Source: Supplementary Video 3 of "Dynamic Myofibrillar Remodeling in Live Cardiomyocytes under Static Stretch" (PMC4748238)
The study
The authors grow single ventricular cardiomyocytes from 3-day-old Sprague-Dawley rats for 5 days in collagen-coated microgrooves (20 µm wide and deep) on an elastic PDMS membrane. They stretch the membrane by about 6%, hold it there, and image the living cells for up to 4 h to study how their myofibrils respond to load.

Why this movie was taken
It belongs to the lateral-stretch experiments, in which the grooves lie perpendicular to the stretch axis. The cell carries no tag for this signal: the greyscale image is second harmonic generation (SHG), which comes from myosin filaments, so bright bands are the myosin-containing parts of sarcomeres. Z-discs are not visible. The cells beat, and each image is reconstructed from the diastolic (relaxed) phase. Single small panel, one focal plane, one image every 10 min. The printed clock, apparently h:min after stretch, runs from 01:20 to 03:10. Yellow arrows at the left are the authors' marks. No scale bar is seen in the frames shown.

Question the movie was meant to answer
Does the arrangement of sarcomeres in a living cardiomyocyte change during sustained lateral stretch, and if so, where, when and how?

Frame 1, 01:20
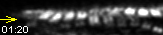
A neonatal rat cardiomyocyte lies confined in a microgroove, and its force comes from myofibrils, chains of sarcomeres running along the groove. In each sarcomere, myosin thick filaments pull actin filaments inward from both Z-discs. SHG arises from the ordered myosin rods, so each bright band marks one sarcomere's A-band, and the dark gaps hold the I-bands and unseen Z-discs. As the stretch pulls across the cell, the load acts mainly sideways on these chains, probably reaching them through costameres and the cytoskeleton. The experiment asks whether a working cell rebuilds its sarcomeres under such load, perhaps by adding material at the myofibril's side.

At 1 h 20 min after stretch, the cell holds one dominant myofibril, but its order is uneven. Compact A-bands at the end away from the arrow suggest dense, well-aligned myosin. Toward the arrow the bands are slanted, as if neighbouring filaments were out of register, and the last ones fade into weak, poorly separated signal. Between these stretches, the bands become dim and split, with fainter blocks alongside; this could be a thinner or misaligned stretch, or myofibrils leaving the focal plane. Weak bands beside the main chain may be thin neighbouring myofibrils. One frame cannot show whether any of this arose from stretch.

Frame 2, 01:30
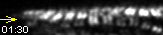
The sarcomere chain keeps its layout over these 10 minutes: the same A-bands can be followed along the main myofibril, with the slanted ones still toward the arrow and the dense ones at the far end. The cell has neither inserted nor lost a clear sarcomere, so any response to lateral load is slow compared with its beating.

The side blocks along the middle stretch give somewhat stronger SHG, and the dim terminal sarcomeres near the arrow look slightly more distinct. More myosin, or better-aligned myosin, could do this, but so could a small shift of the myofibril into focus, and one interval cannot separate them.

The paired stripes in the middle A-bands are clearer now. I earlier read this splitting as possible thinning or misalignment, but the stripes sit well within one sarcomere spacing, so they are more probably the two myosin halves of an A-band either side of the rod-only M-region, where opposing rods cancel the SHG.

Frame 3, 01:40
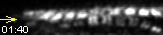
The cell keeps the same sarcomeres in the same order over this interval, so steady lateral load is still not visibly adding or removing any. The side blocks of the middle stretch do not gain further SHG, and the terminal bands near the arrow blur again, so the small gains I noted at 01:30 were probably focus or flicker rather than myosin assembly.

The side blocks now read more clearly as a second row of A-bands that meets the main myofibril at the middle stretch and diverges from it toward the far end. The two rows are beginning to slide past each other lengthwise. Since 01:20 the side row's stripes at the junction have shifted about an eighth of a sarcomere toward the arrow, while the main-row stripes above them moved slightly the other way, so stripes that started in line are now slightly out of step. Opposite directions argue against simple drift of the whole cell, though a tilting focal plane could contribute. The bent stripes need not be bent filaments: in zebrafish muscle, staggered neighbours give curved SHG that bridges places without myosin (PMC4676038).

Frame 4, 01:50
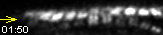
The cell keeps the two joined myofibrils slightly out of register at the junction. In the first junction sarcomere, the main and side rows form nearly continuous striped columns, but the upper stripes still sit about a tenth of a sarcomere nearer the far end than the lower ones, whereas they were in line at 01:20. In the second, the stripes have lost contrast but keep their curve. The rows have therefore slid apart a little since the start and have not yet come back into step. The A-band just beyond, toward the far end, gives stronger SHG and slants more, while the side row beneath it stays dim. The sarcomere count does not change.

If this offset is real, existing sarcomeres are moving by a fraction of their length and none is being built. Neighbouring Z-discs are known to be tied sideways by desmin, so load across the cell, together with each beat, could shear these links. That link is a guess here, because Z-discs are unseen. A slight focus change could also alter the stripes, since several A-bands nearer the arrow dim too, so the offset must persist or grow to count as remodelling.

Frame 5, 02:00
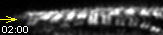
The cell shows its largest change so far, with ordered myosin across more of its width. At the end by the arrow, a side block that was barely visible before doubles its SHG and shows two slanted stripes reaching sideways from the myofibril. A faint strip of signal also appears along the upper edge of the arrow half, about half as strong again as at 01:50. This could be myosin filaments coming into register or being added at the myofibril's sides, the kind of change lateral load might favour. But these terminal bands have brightened and blurred before, so the gain must last.

The side row beyond the junction also resolves into paired stripes, while its far-end neighbours in the main row lose SHG and show their two halves. Opposite changes in adjoining rows, all within one interval, fit a small focus shift better than myosin moving between myofibrils.

The junction's striped columns brighten, but the two rows come no closer into register. The side row at the far end has now slid about a fifth of a sarcomere toward the arrow since 01:20, while the A-bands near the arrow edge the other way. The same sarcomeres remain along the chain, so none has clearly been inserted lengthwise.

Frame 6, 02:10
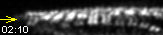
The sideways block of myosin at the terminal sarcomere near the arrow has lasted a second frame, and the two slanted stripes that appeared with it at 02:00 are a little clearer, like the paired A-band halves elsewhere. This suggests filaments arranged as a sarcomere rather than loose myosin, in register enough for a central M-region to show. The cell could be aligning existing filaments there or adding them at the myofibril's side, but SHG alone cannot separate these. The faint strip along the upper edge of the arrow half also persists, so both sides of the myofibril keep what they gained.

The first junction column is now clearly split into two stripes across both rows, but these lean: their upper parts stay about an eighth of a sarcomere nearer the far end than their lower parts. The rows are therefore joined but staggered, and the column does not show lateral registration improving. The second column's stripes remain bowed.

Faint blocks beside the slanted sarcomeres next to the junction are slightly clearer, though still within flicker. The chain keeps its sarcomere count, so any added order so far is sideways, not lengthwise.

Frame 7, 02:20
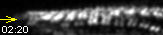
Order in the cell changes little overall, with the clearest local change around the junction. The main-row sarcomere just arrow-side of the junction, a low pair of spots at 02:10, now has paired, slanted stripes because its SHG is spread more toward the upper edge. Its total signal is unchanged, so this fits a change in filament register or focal height better than added myosin. Beneath it and its neighbour, the faint side blocks persist and separate more cleanly. They probably belong to a thin neighbouring myofibril, whose A-bands sit nearer the arrow than those of the main row, partly continuing their slant. This is another pair of rows lying out of step.

The junction's joined columns persist, with the upper stripes still leaning toward the far end. The side row there has slid nearly a quarter of a sarcomere toward the arrow since 01:20 at its far end, while the main row has crept the other way, so lengthwise slip between rows is slow but cumulative. Stripes also sharpen in the side row beyond the junction, so focus may contribute.

The terminal block by the arrow remains, but its two stripes blur together, weakening my 02:10 suggestion of an ordered sarcomere. The chain still shows no lengthwise insertion.

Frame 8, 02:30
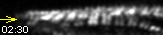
The cell's layout is being shifted along the groove even though individual bands flicker. In the arrow half, every I-band gap of the main row has crept toward the junction, most at the arrow end, by about a quarter of a sarcomere since 01:20. The sarcomeres there are therefore roughly 8% shorter than at first. The side row lies about as far the other way at its far end, so the two rows have sheared against each other. Slow active shortening or release of tension at the arrow end could do this, and so could imperfect selection of the relaxed phase, though that would not easily give a steady trend.

At the first junction column, the upper stripes have slipped to about a quarter of a sarcomere from the lower ones, so it now reads as staggered. The sarcomere just arrow-side of it dims slightly without losing height, and the thin neighbouring myofibril beneath blurs.

The terminal block separates again into slanted stripes. Because it has stayed since 02:00, lasting myosin at the myofibril's side is credible; filaments added there or brought into the focal plane would look alike. At the far end, some main-row A-bands lose SHG while their slanted halves stand out, probably from slight tilt or focus change. No sarcomere is inserted along the chain.

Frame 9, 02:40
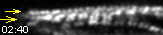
The myosin at the arrow end now reads as two parallel rows instead of one row of slanted A-bands. A separate series of A-bands runs along the myofibril's upper edge with a dark seam beneath it, and the authors mark this row with a second arrow. The change is not confined to that end: fine stripes, about half a sarcomere apart like paired A-band halves, run along the upper edge as far as the junction, and the far-end A-bands gain nearly half again as much SHG on their upper side. The cell has probably gained a distinct upper myofibril in this plane, by adding filaments sideways or by splitting the existing bundle, and both would put more sarcomeres in parallel across the loaded direction. A thin myofibril moving into focus along its whole length could look the same, so the row must last.

The upper edge has given a weak strip of signal since 02:00, so the row was not built from nothing in 10 minutes. The upper A-bands lie a third to a half of a sarcomere out of step with those below. This revises my first reading of the slant, because staggered neighbours produce diagonal SHG between them (PMC4676038).

The first junction column persists with its rows staggered, and the lower side block near the arrow remains. No lengthwise insertion is visible.

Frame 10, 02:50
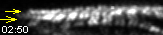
The upper row of A-bands lasts a second frame, so the arrow end still carries two myosin rows in parallel, but they are not cleanly separate in the image. The dark seam survives nearest the arrow. A little farther along, lower-row A-bands give broader, stronger SHG and slant up into the upper row, partly closing the gap. The rows lie about a third of a sarcomere out of step, and staggered neighbours can generate diagonal SHG across a gap that holds no myosin (PMC4676038), so these bridges need not be filaments joining the rows. Filaments added at the lower row's side could also fill the seam, as could blur from a small focus shift, so one frame does not show fusion.

The first junction column, in which the two rows have slipped apart since the start, keeps its SHG, but its stripes break into a crossed pattern. That fits staggered rows better than myosin loss. Just beyond it, the side row's stripes reach closer to the main row, though faintly. The A-bands of the arrow half creep farther toward the junction. No sarcomere is visibly inserted lengthwise, so the candidate for lasting change remains the sideways arrangement, now joined by this slow slip.

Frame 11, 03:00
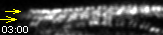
The upper row of A-bands persists for a third frame and is now the stronger one at the arrow end, so the cell holds at least two parallel myosin rows there. The dark seam has reopened, so the partial closing at 02:50 was not lasting fusion. The fine stripes along the upper edge, present since 02:40, become stronger and reach past the junction, and the far-end A-bands again gain SHG on their upper side and lose it below. This suggests that one upper bundle runs past many sarcomeres instead of ending near the arrow.

Meanwhile, the broad lower-row A-bands lose SHG and resolve into thin slanted pairs. Myosin could not plausibly move between rows on this scale in 10 minutes. A small change in focal height, favouring the upper bundle, is likelier, and the sharper stripes in the side row fit that. The row's persistence therefore supports a real sideways arrangement, but its brightness does not measure new assembly.

The arrow-half sarcomeres again shift toward the junction, by about a third of a sarcomere in total since 01:20. The first junction column keeps a strong lower block, but its middle dims, and its two rows are joined still less evenly than at 02:50. No lengthwise insertion is visible.

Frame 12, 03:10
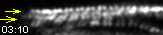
The upper row of A-bands lasts a fourth frame, and its fine stripes can now be followed past the junction toward the strong A-bands at the far end, whose signal has itself moved toward the upper edge since 01:20 and faded below. The upper bundle may therefore run the length of the field, with the lower slanted bundle alongside it nearer the arrow. That would fit splitting or sideways addition along an existing myofibril, although a neighbouring bundle coming into focus remains possible. The two rows stay a third to a half of a sarcomere out of step.

At the junction, the upper-edge stripes gain SHG while the first column's middle and lower blocks weaken, and the slanted A-band just beyond also dims. The column that began in register at 01:20 has thus ended staggered and uneven.

By the end, the cell still shows no clear lengthwise insertion. Instead, the arrow-half sarcomeres are about a tenth shorter than at 01:20, and the gap nearest the arrow has shifted about half a sarcomere toward the junction, while the far-end side row lies about a fifth of a sarcomere the other way. The best-supported changes are this slip between rows and the parallel arrangement first resolved about 2 h 40 min after stretch; without an unstretched control here, load cannot be shown to have caused either.

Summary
A neonatal cardiomyocyte generates force through myofibrils, in which myosin thick filaments pull actin toward the middle of each sarcomere. SHG reports ordered myosin rods, so each band is an A-band; its paired stripes are probably the two myosin halves on either side of the M-region. At 01:20 the main myofibril had compact A-bands at the far end and slanted ones near the arrow, with a second row joining it midway in good register. From then on the rows slid past each other lengthwise. The arrow half of the main row crept toward the junction, its sarcomeres becoming about a tenth shorter, while the side row moved up to a quarter of a sarcomere toward the arrow, so the first junction column went from aligned to staggered. At 02:00 a side block near the arrow doubled its SHG, and a faint strip appeared along the upper edge. At 02:40 this strip resolved into a second row of A-bands, running along the edge to the junction with a matching gain at the far end. It persisted and strengthened to 03:10, although the seam partly closed at 02:50. This probably reflects lengthwise splitting, sideways addition of filaments or a neighbouring bundle entering focus.

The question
Partly. Sarcomere arrangement does change, in two ways. One row of slanted A-bands in the arrow half becomes two parallel rows, weakly from 02:00 and resolved at 02:40, still present at 03:10. Adjacent rows also lose register gradually from 01:20 onward. There is no clear lengthwise insertion. Splitting remains plausible, because the slanted bands already suggested staggered filaments and the upper edge held weak signal before the row resolved. Addition using the existing myofibril as a template is also possible. So is a change of focal height, since the main gains came in steps that affected the whole field. The movie cannot show that stretch caused the changes, since it has no unstretched control and begins 80 min after loading.

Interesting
First, the upper and lower rows lie a third to a half of a sarcomere out of step. In zebrafish muscle, such staggered neighbours give diagonal and curved SHG in places without myosin (PMC4676038), so the slanted bands here may reflect stagger between bundles rather than tilted filaments. Confidence is moderate for the stagger and low for myofibril splitting. Z-stacks with tagged α-actinin, from before stretch, could distinguish these.

Second, the rows at the junction began in register and slipped by about a quarter of a sarcomere, moving in opposite directions. Sideways Z-disc links, such as desmin, might be yielding under shear, though focal tilt could contribute. Confidence is moderate for the slip and low for the cause. Desmin knockdown with focus-locked volume imaging would test this.

Third, A-bands switched between solid and paired stripes. The compact far-end bands dimmed and showed split halves from 02:00; by 03:10 they were strong again, but nearer the upper edge. This could reflect changing filament register, tilt or focal height, or imperfect selection of the relaxed phase. I am confident of the switching but not its cause. Polarization-resolved SHG in relaxed cells, for example with a myosin inhibitor, would separate structure from beating, and deliberate focus steps would measure the optical contribution.

